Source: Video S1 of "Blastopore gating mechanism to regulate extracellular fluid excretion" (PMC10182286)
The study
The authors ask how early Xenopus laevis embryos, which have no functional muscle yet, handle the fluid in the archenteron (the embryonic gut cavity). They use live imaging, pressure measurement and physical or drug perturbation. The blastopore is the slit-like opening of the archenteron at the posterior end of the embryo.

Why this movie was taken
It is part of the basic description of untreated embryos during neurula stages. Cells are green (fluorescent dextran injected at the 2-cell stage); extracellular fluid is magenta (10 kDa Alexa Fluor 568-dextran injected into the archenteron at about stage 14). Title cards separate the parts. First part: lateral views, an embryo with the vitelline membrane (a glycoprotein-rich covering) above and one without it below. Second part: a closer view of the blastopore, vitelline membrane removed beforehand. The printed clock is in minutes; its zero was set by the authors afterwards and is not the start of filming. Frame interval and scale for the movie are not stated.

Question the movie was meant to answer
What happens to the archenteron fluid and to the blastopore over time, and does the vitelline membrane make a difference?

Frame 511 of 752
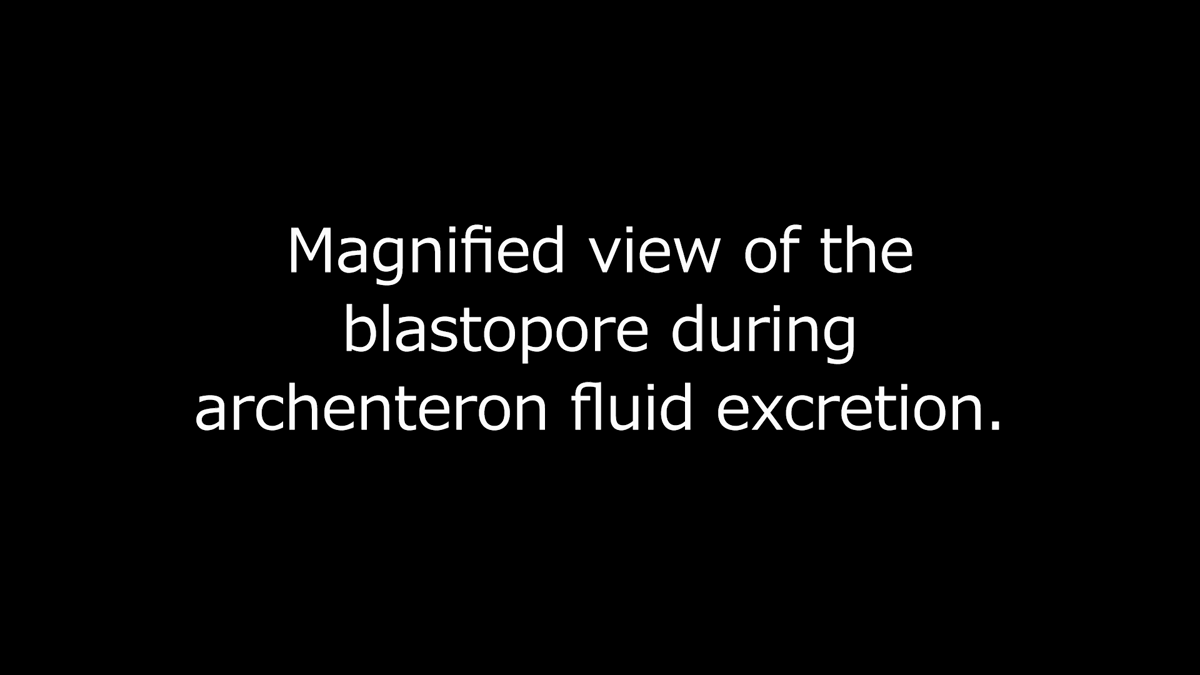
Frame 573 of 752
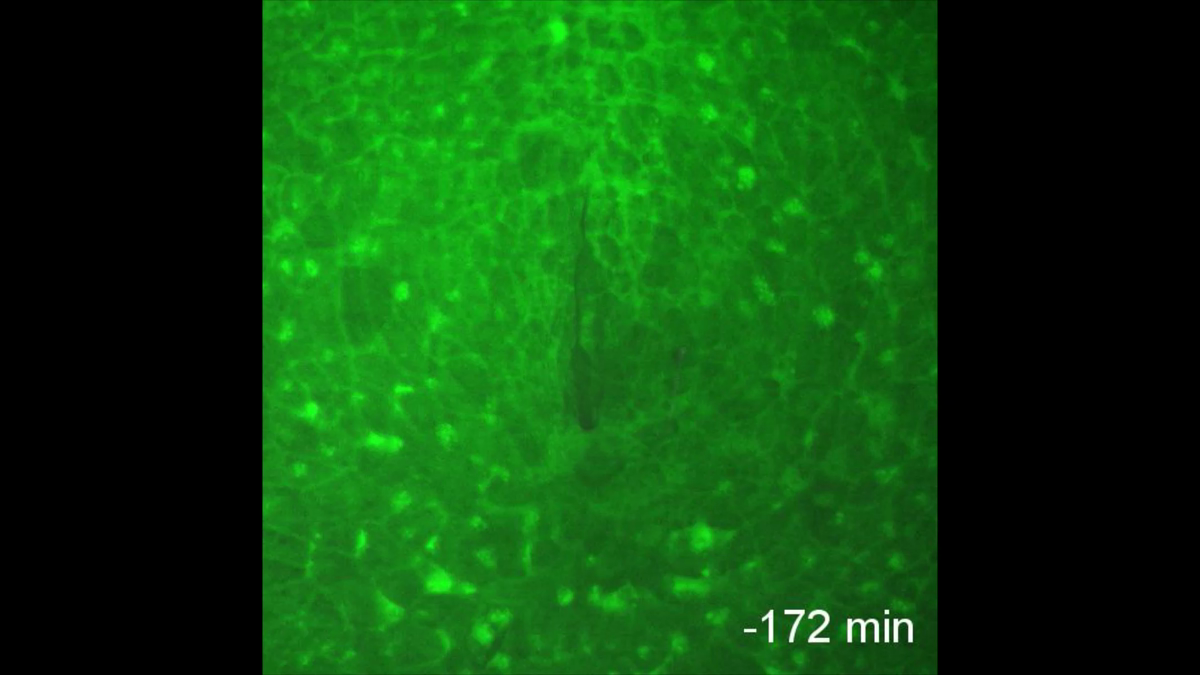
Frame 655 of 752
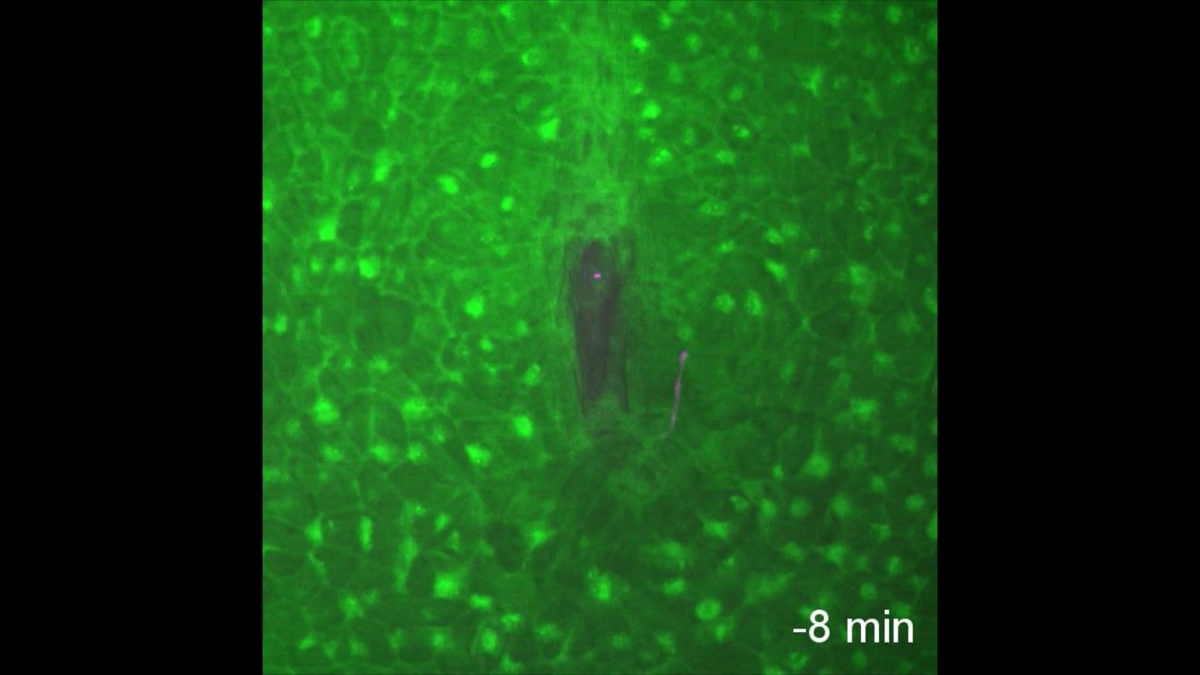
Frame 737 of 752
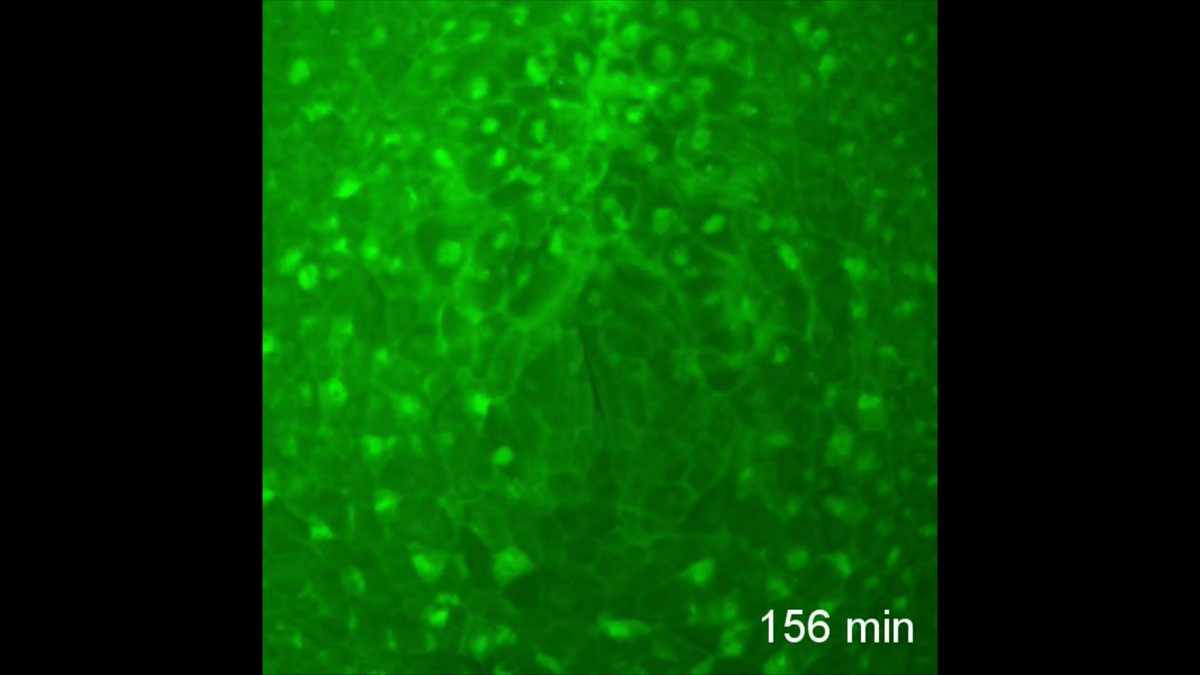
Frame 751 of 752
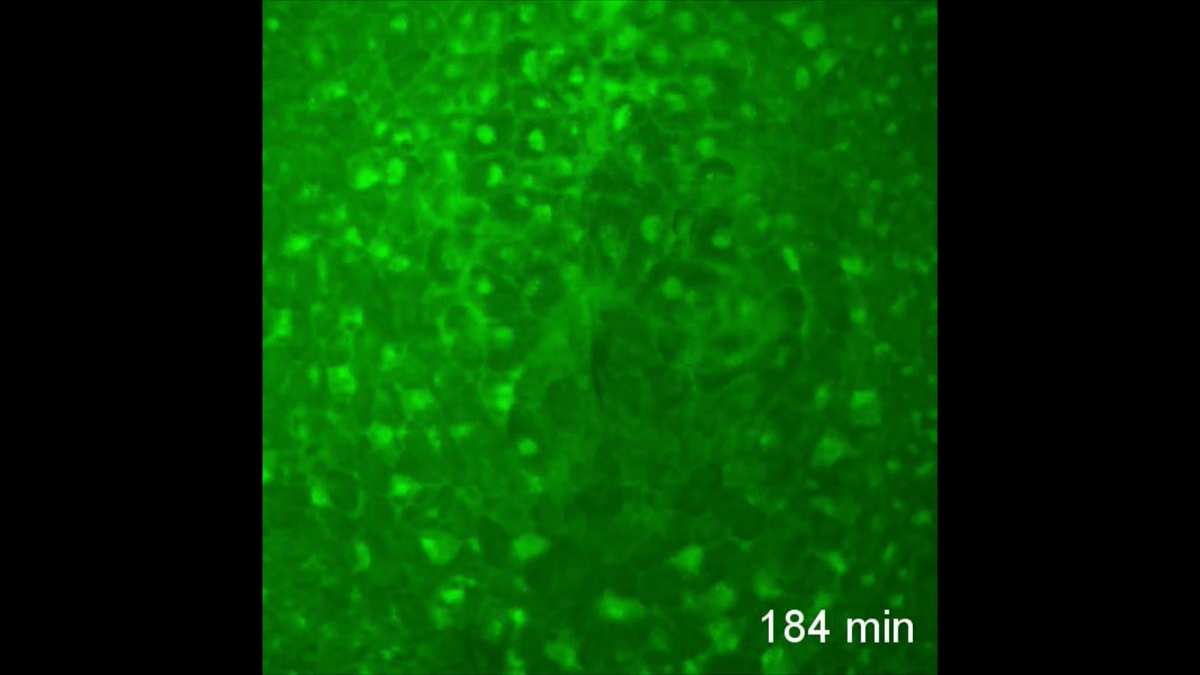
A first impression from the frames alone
Discharge goes with reopening of an almost closed dorsal midline, exposing a hidden cell sheet that is later covered again. Seen: at -4 min the midline dorsal to the slit is a narrow streaked band. At 36 min a wide, sharply bordered strip of small cells lies there, bathed in dextran, and the flanks are farther apart. At 72 min it is still exposed, at 108 min it has narrowed to a groove, and by 148 min it is covered. The strip holds almost none of the compact bright cells that dot the flanks, so it looks like a different tissue (posterior neural floor or everted blastopore lining) and not stretched epidermis. Established: Xenopus neural folds normally converge steadily toward closure. Inference: release may reverse a nearly complete closure for more than an hour, through outflow prying the folds apart, loss of turgor changing tissue tension, or the inner lining rolling outward and then back in.

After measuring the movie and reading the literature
Closing dorsal groove springs open during gut emptying
In the one frog embryo filmed closely, the nearly closed groove along the rear of its back widened again as the gut cavity emptied, undoing about three hours of closing near the midline, and then shut.

The tests that would settle the cause are missing: there is one embryo in this view, no plugged or pre-drained counterpart, no depth and no tissue marker. What can be settled is whether the tissue moved as described, and it did.

Before the gut cavity empties, epithelium on both sides of the posterior midline converges for nearly three hours. From the first steps after dye emerges the movement turns round. All 21 tracked dorsal cells nearest the midline moved outward in the next 40 min, and 74 of 75 within 200 px over the dorsal and slit levels, against 6 of 54 farther out. Near the midline the separation returned to its value of three hours earlier, about 252 px from 146, then fell again. Twelve of 15 dorsal inner cells completed the in-out-in sequence; over the wider zone 43 of 62 did. Kymographs and frame-to-frame matching agree.

The strip between the flanks was not a newly exposed hidden sheet, for the most part. Its tissue tracks back to the same midline, packed into 63 instead of 160 px. It widened 2.7-fold, hardly lengthened, and the flanks shortened. Widening of cells and unfolding of groove walls look alike without depth, and some projection change is possible. By 136 min the flanks had met over it.

The ventral side behaves differently. Left ventral cells were spreading before release (10 of 18), and only 3 of 27 ventral cells completed the cycle. This early spreading fits the authors' proposal that ventral constriction relaxes first. Their pressure readings, still about 10 Pa at the excretion stage, speak against pressure loss as the trigger. Deflation is real in another embryo of the movie (outline down 12%), and outflow may contribute, but the groove stays wide after most dye has gone. I cannot choose between these.

The source paper explains how the blastopore opens. Its seven main figures and the text read do not report the dorsal reversal; Figure 7 draws the dorsal contracted strip as unchanged on opening. Imposed ectoderm contraction is known to reverse movement in Xenopus closure. Reversal at the embryo's own fluid release was not found in six searches of titles and abstracts.

Verdict: reopening and re-closure are seen in this embryo; the hidden-sheet reading is not supported; a causal link to release is plausible and untested. A second close-view embryo should come first.

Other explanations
1. Ventral relaxation slackens the whole rim and remaining pressure pushes it open (the paper's gate extended dorsally). For: ventral spreading precedes release on the left (10 of 18 cells); pressure persists during excretion. Against: right ventral cells did not precede (0 of 9); ventral and dorsal time courses differ. About 0.4 as the driver.
2. Deflation changes tension or geometry. For: outline shrinks in the same window in another embryo. Against: pressure had not fallen in the paper's excretion-stage embryos; no same-embryo measure. About 0.25 as the driver.
3. Outflow pries the folds apart. Against: separation is near its peak at 72-88 min, when slit dye had fallen from 200 to 91. It could still start the opening. About 0.1.
4. Reopening set by stage, independent of release. Needs pre-drained embryos. About 0.15.
5. Projection change only: the posterior surface tilts as it sags. For: no depth data; flanks foreshorten. Against: x2.7 in one axis and x1.09 in the other, with fixed outer cells. About 0.15-0.2 instead of reopening.
6. Hidden lining rolled out: back-tracking places the strip at the midline already at 0 min; steep walls or entry at the borders are not excluded. About 0.15 as main source.
7. Dye illusion, drift or zoom: rejected. Under 0.05.
(1-4 compete as causes; 5-7 compete as readings of the movement.)

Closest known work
PMC10182286 (source, opened): blastopore opens at release and ventral apical surfaces widen in fixed embryos. Left as new: tracked reversal and re-closure of the dorsal midline.
PMC9340557 (opened by keyword), nearest outside paper: raising surface-ectoderm contractility slows Xenopus neural closure and reverses ectoderm movement. Same: closure can be reversed mechanically. Left as new: reversal without an imposed contraction, at the embryo's own fluid release, with strip widening.
PMC5106510 (opened by keyword): closure model that states hydrostatic pressure was neglected; no reopening.
PMC6633395 (search result only): Rho-kinase block widens the mouse posterior neuropore via larger apical areas; drug and species differ.
PMC9868421, PMC10733383 (search results only): Xenopus closure mechanics; abstracts do not mention fluid release.

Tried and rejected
Dye width as proof of opening: rejected, dye appears in one step. Zoom or drift: rejected by outer cells (6 of 54 outward). Hidden sheet as main source: not supported. A symmetric dorsal and ventral cycle: rejected, only 3 of 27 ventral inner and middle cells complete it. Pressure loss as trigger: weakened by Fig 2. Outflow as what holds it open: weakened. One stretch run returned no output and was repeated. No cell-by-cell segmentation of the strip because of blur, so identity rests on patch matching. Seven searches (the seventh slot unused) is not claimed: six were run; they match titles and abstracts only, and older amphibian work is not covered.

